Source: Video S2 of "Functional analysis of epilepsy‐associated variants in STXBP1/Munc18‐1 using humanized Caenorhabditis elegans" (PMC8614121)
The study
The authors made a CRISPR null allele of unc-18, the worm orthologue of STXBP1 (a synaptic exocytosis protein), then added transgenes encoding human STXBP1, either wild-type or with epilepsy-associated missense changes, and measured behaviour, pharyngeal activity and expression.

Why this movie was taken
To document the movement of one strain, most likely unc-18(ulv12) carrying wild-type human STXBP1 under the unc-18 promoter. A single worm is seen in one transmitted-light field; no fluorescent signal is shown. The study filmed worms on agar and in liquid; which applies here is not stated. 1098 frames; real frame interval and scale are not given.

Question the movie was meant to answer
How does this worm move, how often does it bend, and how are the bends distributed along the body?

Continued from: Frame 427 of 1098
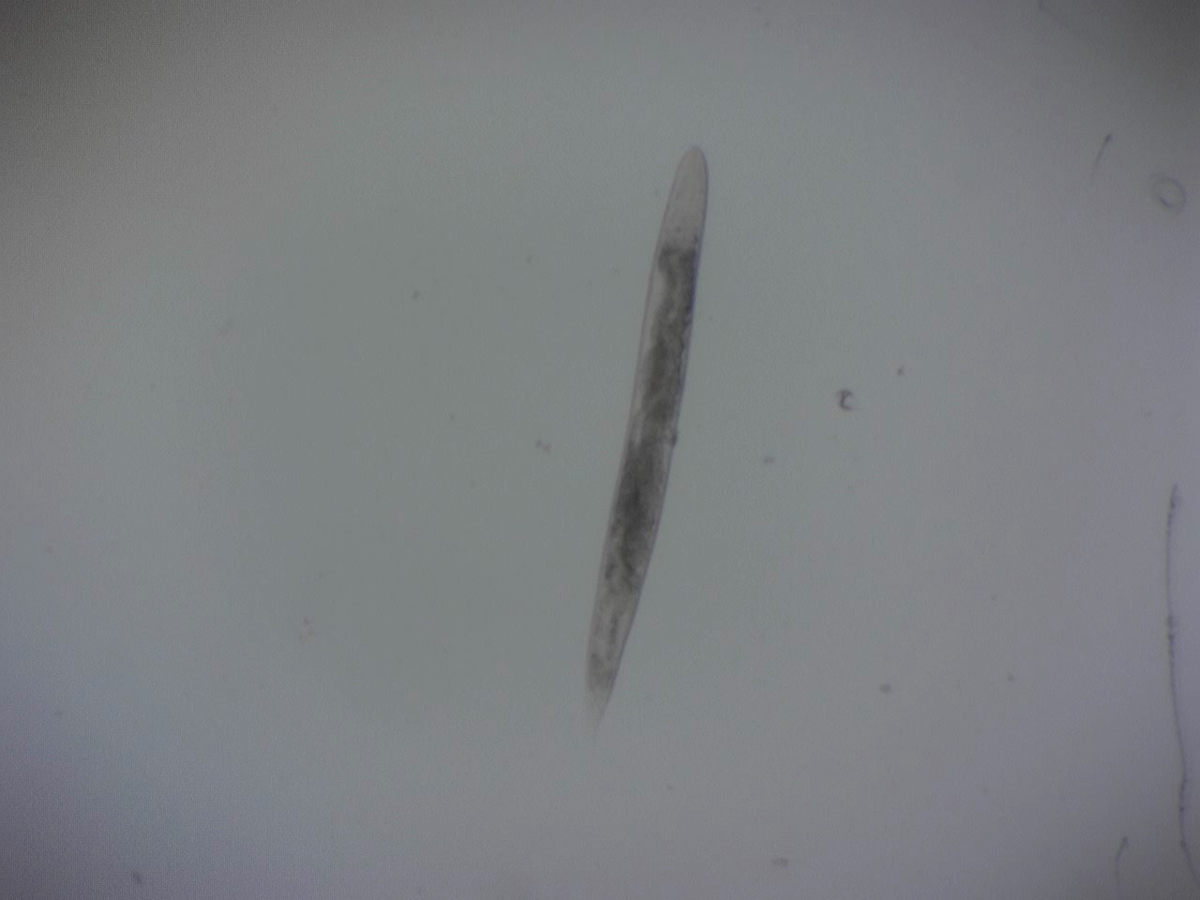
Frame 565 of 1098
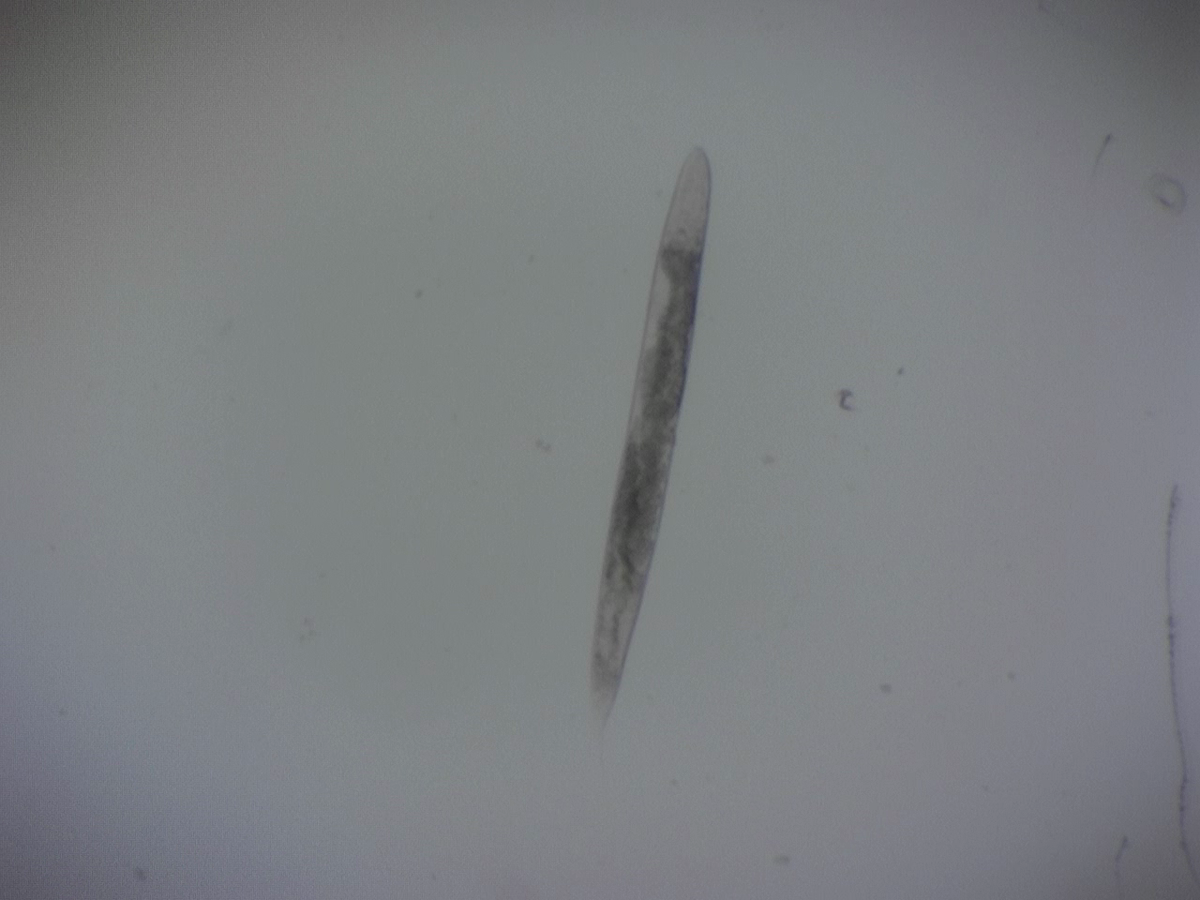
The worm's locomotor system stays quiet, with no new bend: the pause now fills more than half of the movie so far. What changes is slow and small. The tail eases toward the projection's side by about 1% of body length, leaving the trunk slightly straighter, and the head barely moves.

The worm also probably rolls slightly about its long axis. The mid-body projection gradually sinks from the outline while the front of the intestine changes its apparent shape. A vulva turning away from the edge would look like this, and the projection lies just behind the middle of the body, where a vulva belongs. A small focus shift, or debris turning or coming loose, remains possible.

Because these movements are gradual and make no wave, cuticle and muscle settling, or passive drift, explains them better than a burst of transmitter release. Several fine specks creep together toward the same side, by 0.5–1% of body length, while larger ones stay fixed. Still particles therefore cannot exclude flow for movements this small, and a layer of slowly moving liquid around the worm becomes more likely. The prolonged quiet fits sparse motor output, but doesn't identify its cause or the strain.

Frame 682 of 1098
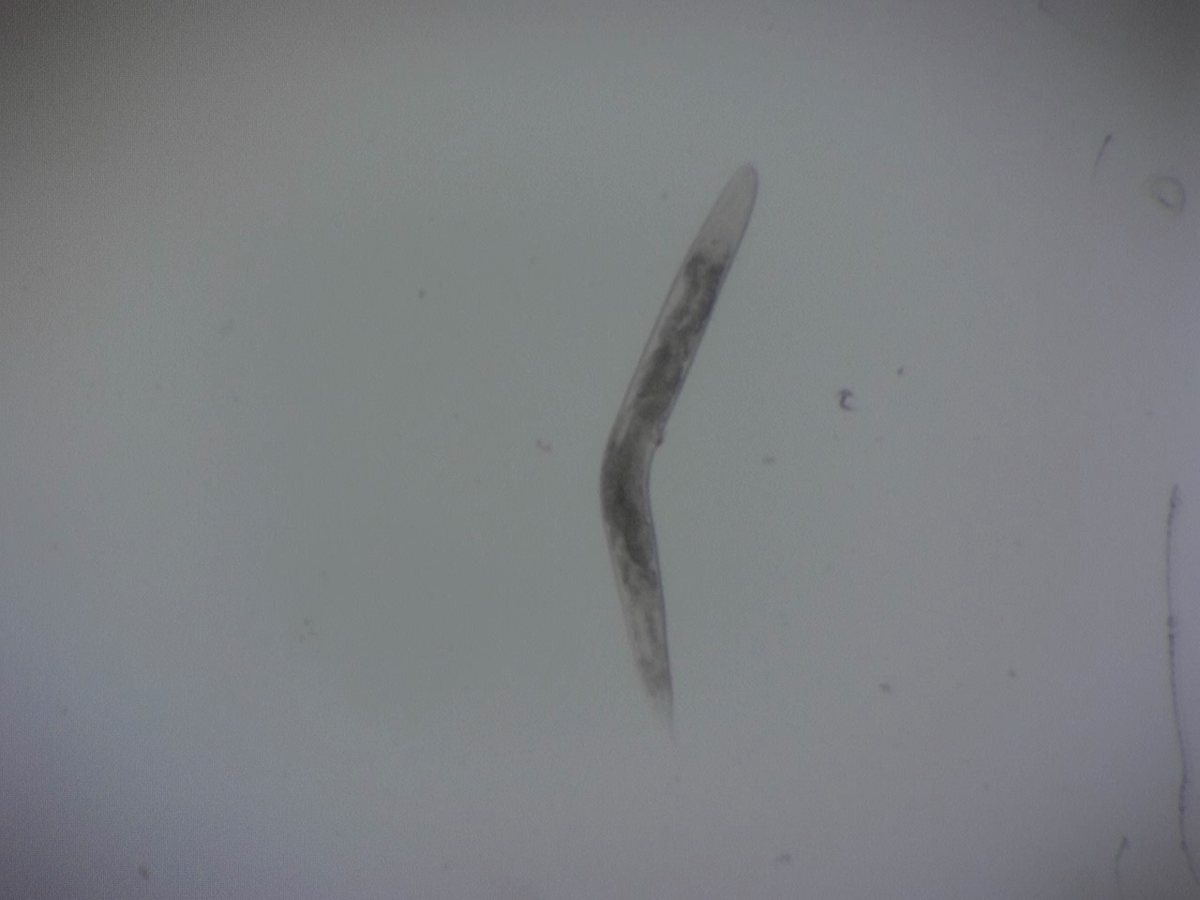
The worm breaks its long pause with a new active bend at mid-body. It lies almost straight for most of the interval, then within the last tenth or so its anterior trunk swings about 15° and its tail about 20° toward the projection's side, while the mid-body shifts the opposite way. Nearby particles stay put, and a change this abrupt after such stillness points to muscle contraction rather than drift.

This stroke resembles the first: same side, with the apex just behind the projection and the head and neck nearly straight. If that side is ventral, mid-body VA/VB neurons are probably firing together without a head-initiated wave. Two like-sided bends hint at a ventral bias, but two events are few.

The projection returns to the outline as the bend begins, so a vulva rolling with the body fits better than my alternative of debris coming loose. The neuromuscular system therefore remained excitable; sparse, intermittent drive explains the pause better than lasting failure of release or contraction. The strain remains unresolved.

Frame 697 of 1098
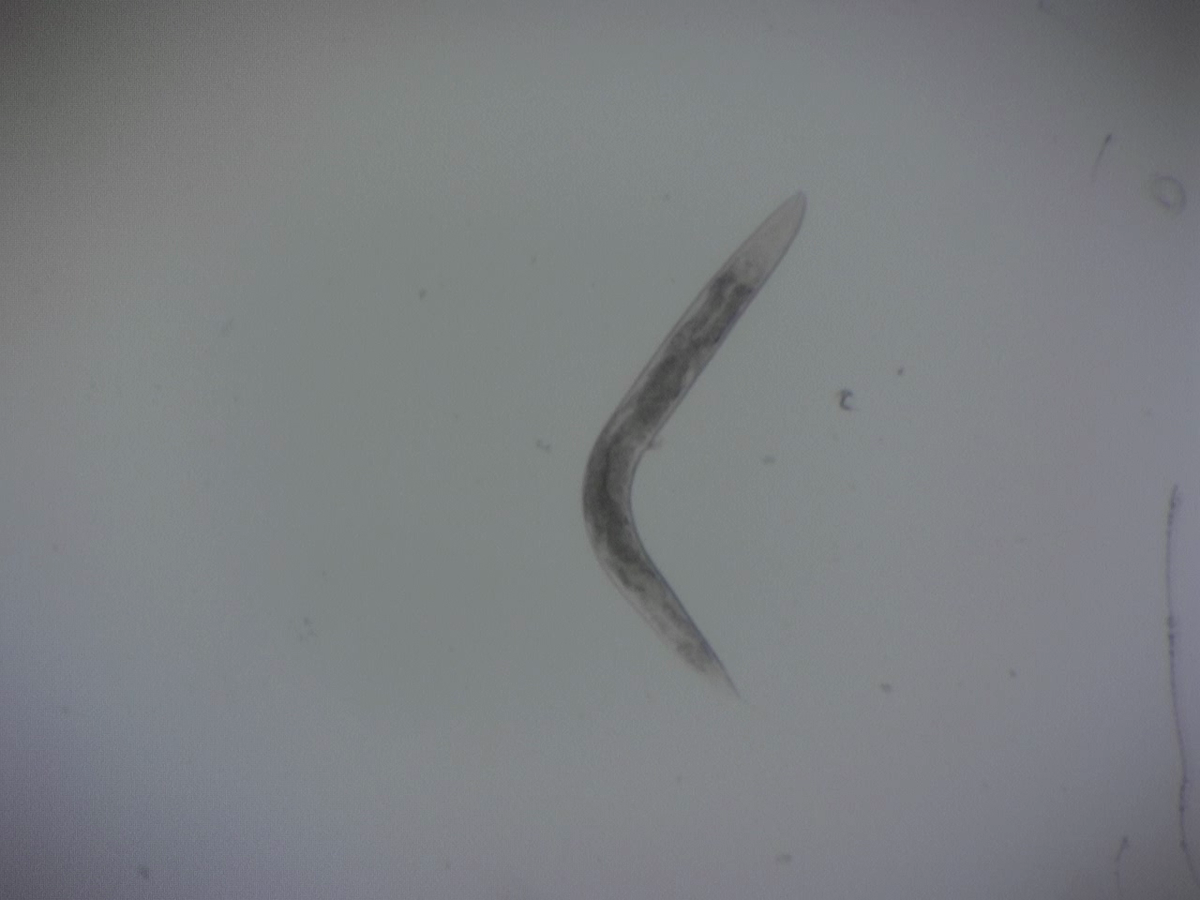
The worm is driving the same mid-body bend deeper, so this is a sustained stroke rather than a twitch. The tail half swings toward the projection's side by roughly 25° and the anterior half by about 12°. Mid-body moves the opposite way while nearby particles hold still. Muscle behind the projection is probably still shortening on the concave, presumably ventral, side under continued VA/VB drive, with DD neurons' GABA letting dorsal muscle stretch.

The anterior half slows late while the tail keeps turning, and the apex slips slightly tailward. That suggests recruitment is creeping backward, perhaps through stretch feedback or electrical coupling, though greater drag on the head half could also explain it. The head and neck stay nearly straight, so no head-led wave is established.

The stroke closes the angle by nearly 40°, much like the first bend did over a similar interval. This animal's rare output is therefore repeatable and smooth; bends are infrequent rather than feeble. Whether the neck joins and the bend reverses remains untested.

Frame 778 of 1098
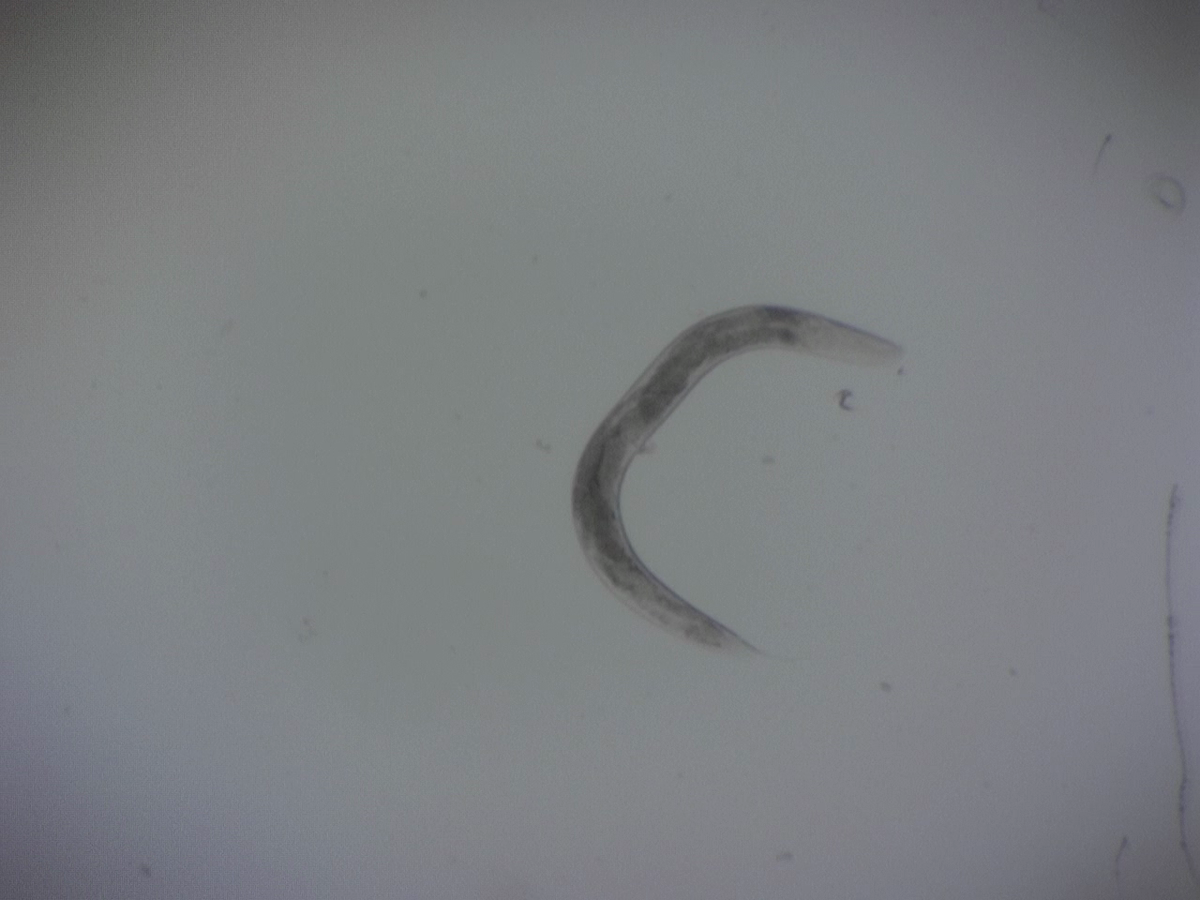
The worm now brings its neck into the same-side bend, repeating the mid-body-then-neck order of its first stroke. Mid-body muscle contracts first: the tail closes by another 15–20°, mostly early, then slows and holds while the anterior trunk barely turns. The head then sweeps inward, by about 65° over the interval and almost all of that in its second half, much faster than the tail did.

The neck bend starts in the front half of the pharynx and travels back past its junction with the intestine into the anterior trunk, from about 12% to nearly 30% of body length, as the head straightens ahead of it. That is a front-to-back wave within this region. Head motor neurons such as SMD and RMD probably start it, with stretch coupling passing it to cord motor neurons, while sustained cholinergic drive, or slow relaxation, holds the mid-body bend.

Because mid-body leads and the two bends stay distinct, two bending zones started separately fit better than one whole-body wave. In other work, mid-body cord circuits can generate bending when the head is silenced (PMC5780042). The head nears a particle only at the end, so touching it did not trigger this bend. Reversal remains untested.

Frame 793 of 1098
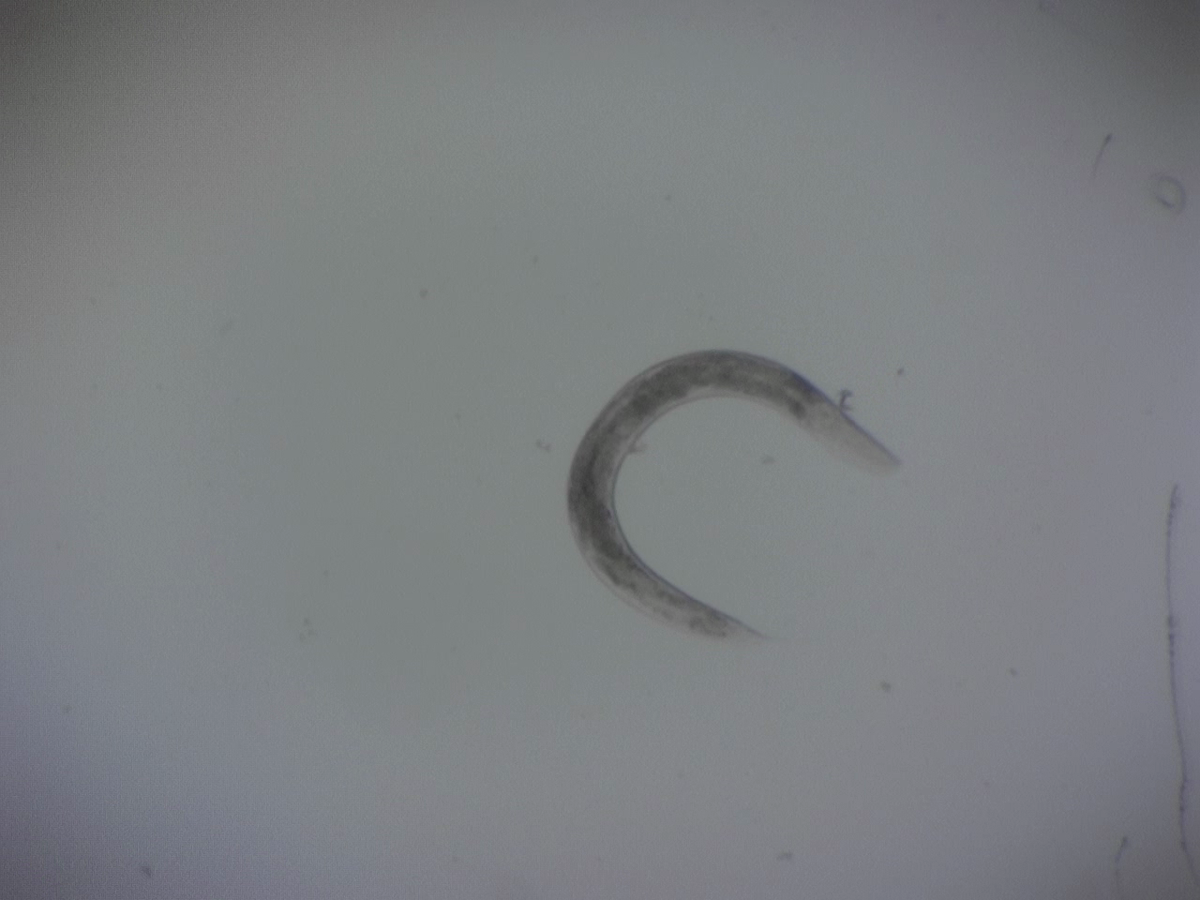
The worm is passing its neck bend backward into the anterior trunk, fusing two separate bends into one continuous C. The trunk ahead of the projection, nearly straight before, becomes curved, while the head stays straight and is carried inward by about 25° at a fairly steady pace. The tail adds only a few degrees, so mid-body muscle is mostly holding its contraction.

If the concave side is ventral, anterior VB neurons are probably being recruited in turn, through proprioceptive coupling to the bent neck, with DD-released GABA letting dorsal muscle lengthen. Spreading curvature could also be partly passive, as the stiff cuticle smooths the bend.

The first stroke merged the same way, so the two zones are linked, and my "loosely coupled" describes their start better than their later behaviour. The head crosses a particle without moving it or recoiling, which also weakens my touch-withdrawal idea for the earlier turn. No reversal has begun.

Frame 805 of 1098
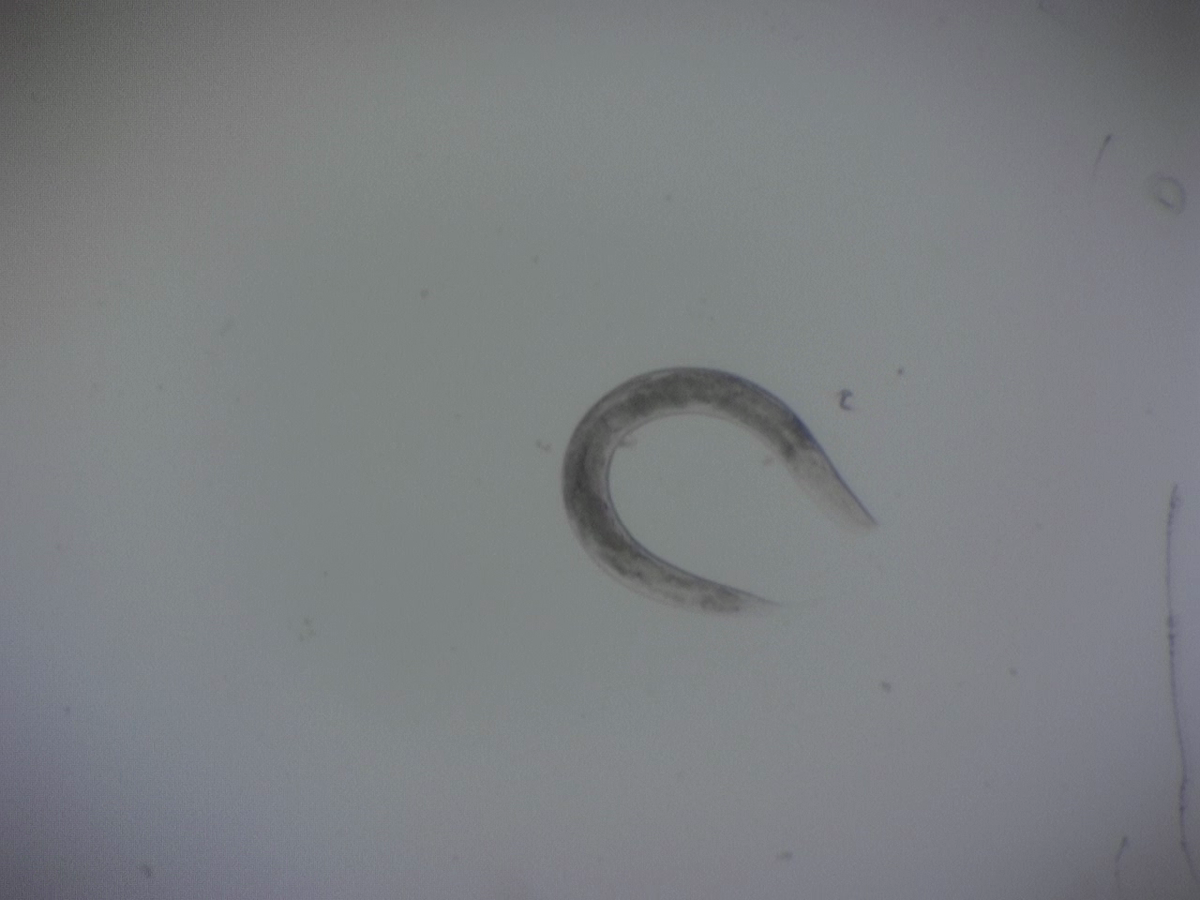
The worm is deepening its single C, which now closes tighter than the first stroke did: head and tail come within about a quarter of a body length, against nearly a third before. No reversal has started. The head and anterior trunk swing inward together by 10–15°, more slowly than before, while the pharynx–intestine junction bends little further. Active shortening is therefore probably moving out of the neck toward muscle around the projection, which would fit VB neurons being recruited in sequence.

The tail half also turns inward by nearly 10°, having been nearly still. The body around the projection turns with the anterior trunk, whereas everything behind the bend turns with the tail almost as one piece. The added curvature, about 15°, therefore lies just in front of and behind the projection. Mid-body muscle is probably contracting again under ventral cholinergic drive and carrying the tail, although in an unanchored body the rear would also turn partly as a mechanical reaction.

The slowing head suggests the stroke is nearing its limit, as rising cuticle tension opposes the muscle. The head slides clear of the particle without recoiling, so touch again triggers no visible withdrawal.

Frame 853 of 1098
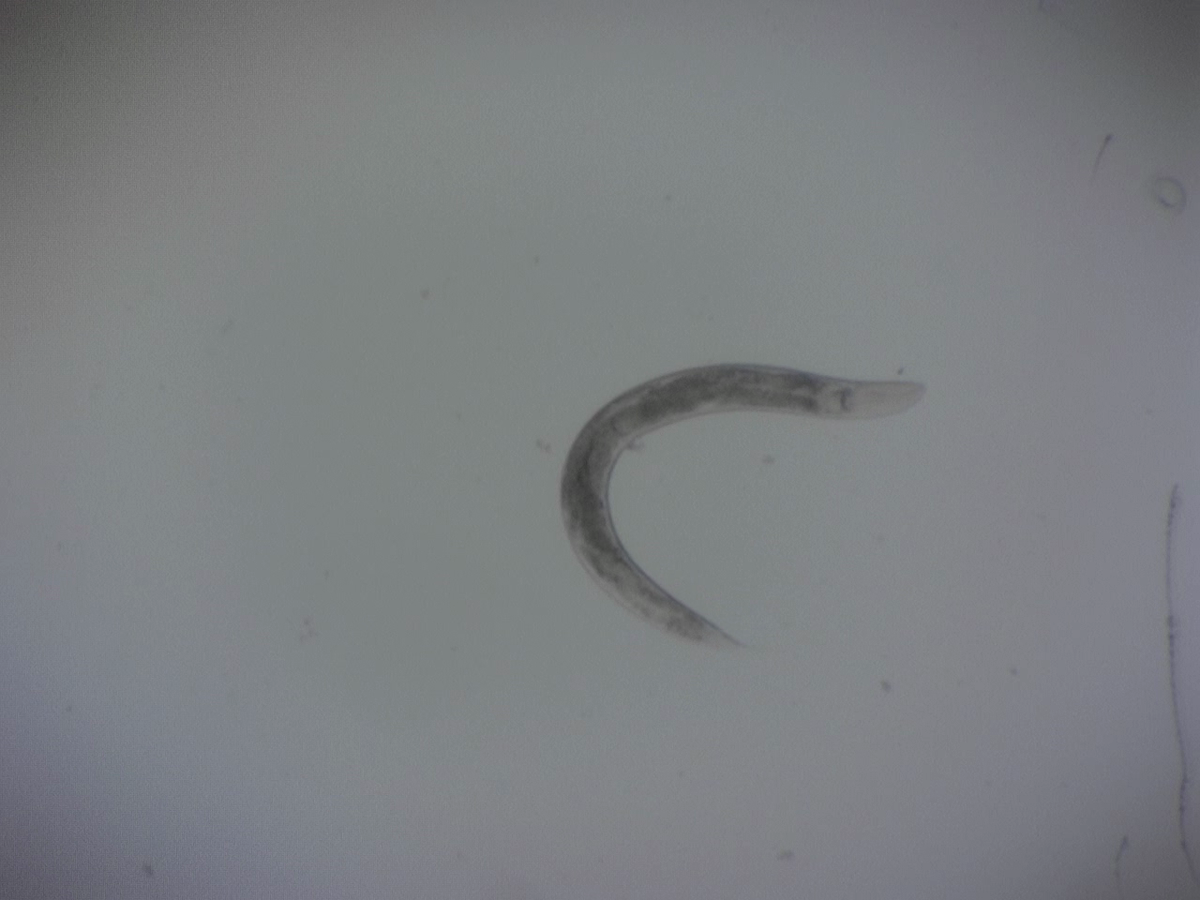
The worm has started to reverse its bend, again head first. The head curls toward the outer side while the anterior trunk is still curved, producing a small counter-bend of about 20° at the pharynx-intestine junction. The trunk behind it then straightens, so the head swings outward by about 45° in all, faster late than early. The tail stays nearly still at first, then opens by 15-20°. Mid-body remains curved in its original direction.

Head motor neurons such as SMD and RMD have probably switched sides. If the concave side is ventral, dorsal DB drive and ventral VD inhibition may now be passing down the anterior cord. The early counter-bend argues for active head muscle contraction, though waning ventral drive and cuticle recoil could open the trunk and tail, and the counter-bend has already lessened.

Both strokes have now ended in this front-to-back order, so the release sequence is repeatable. The head overlaps a stationary particle only late, so touching it didn't trigger the turn.

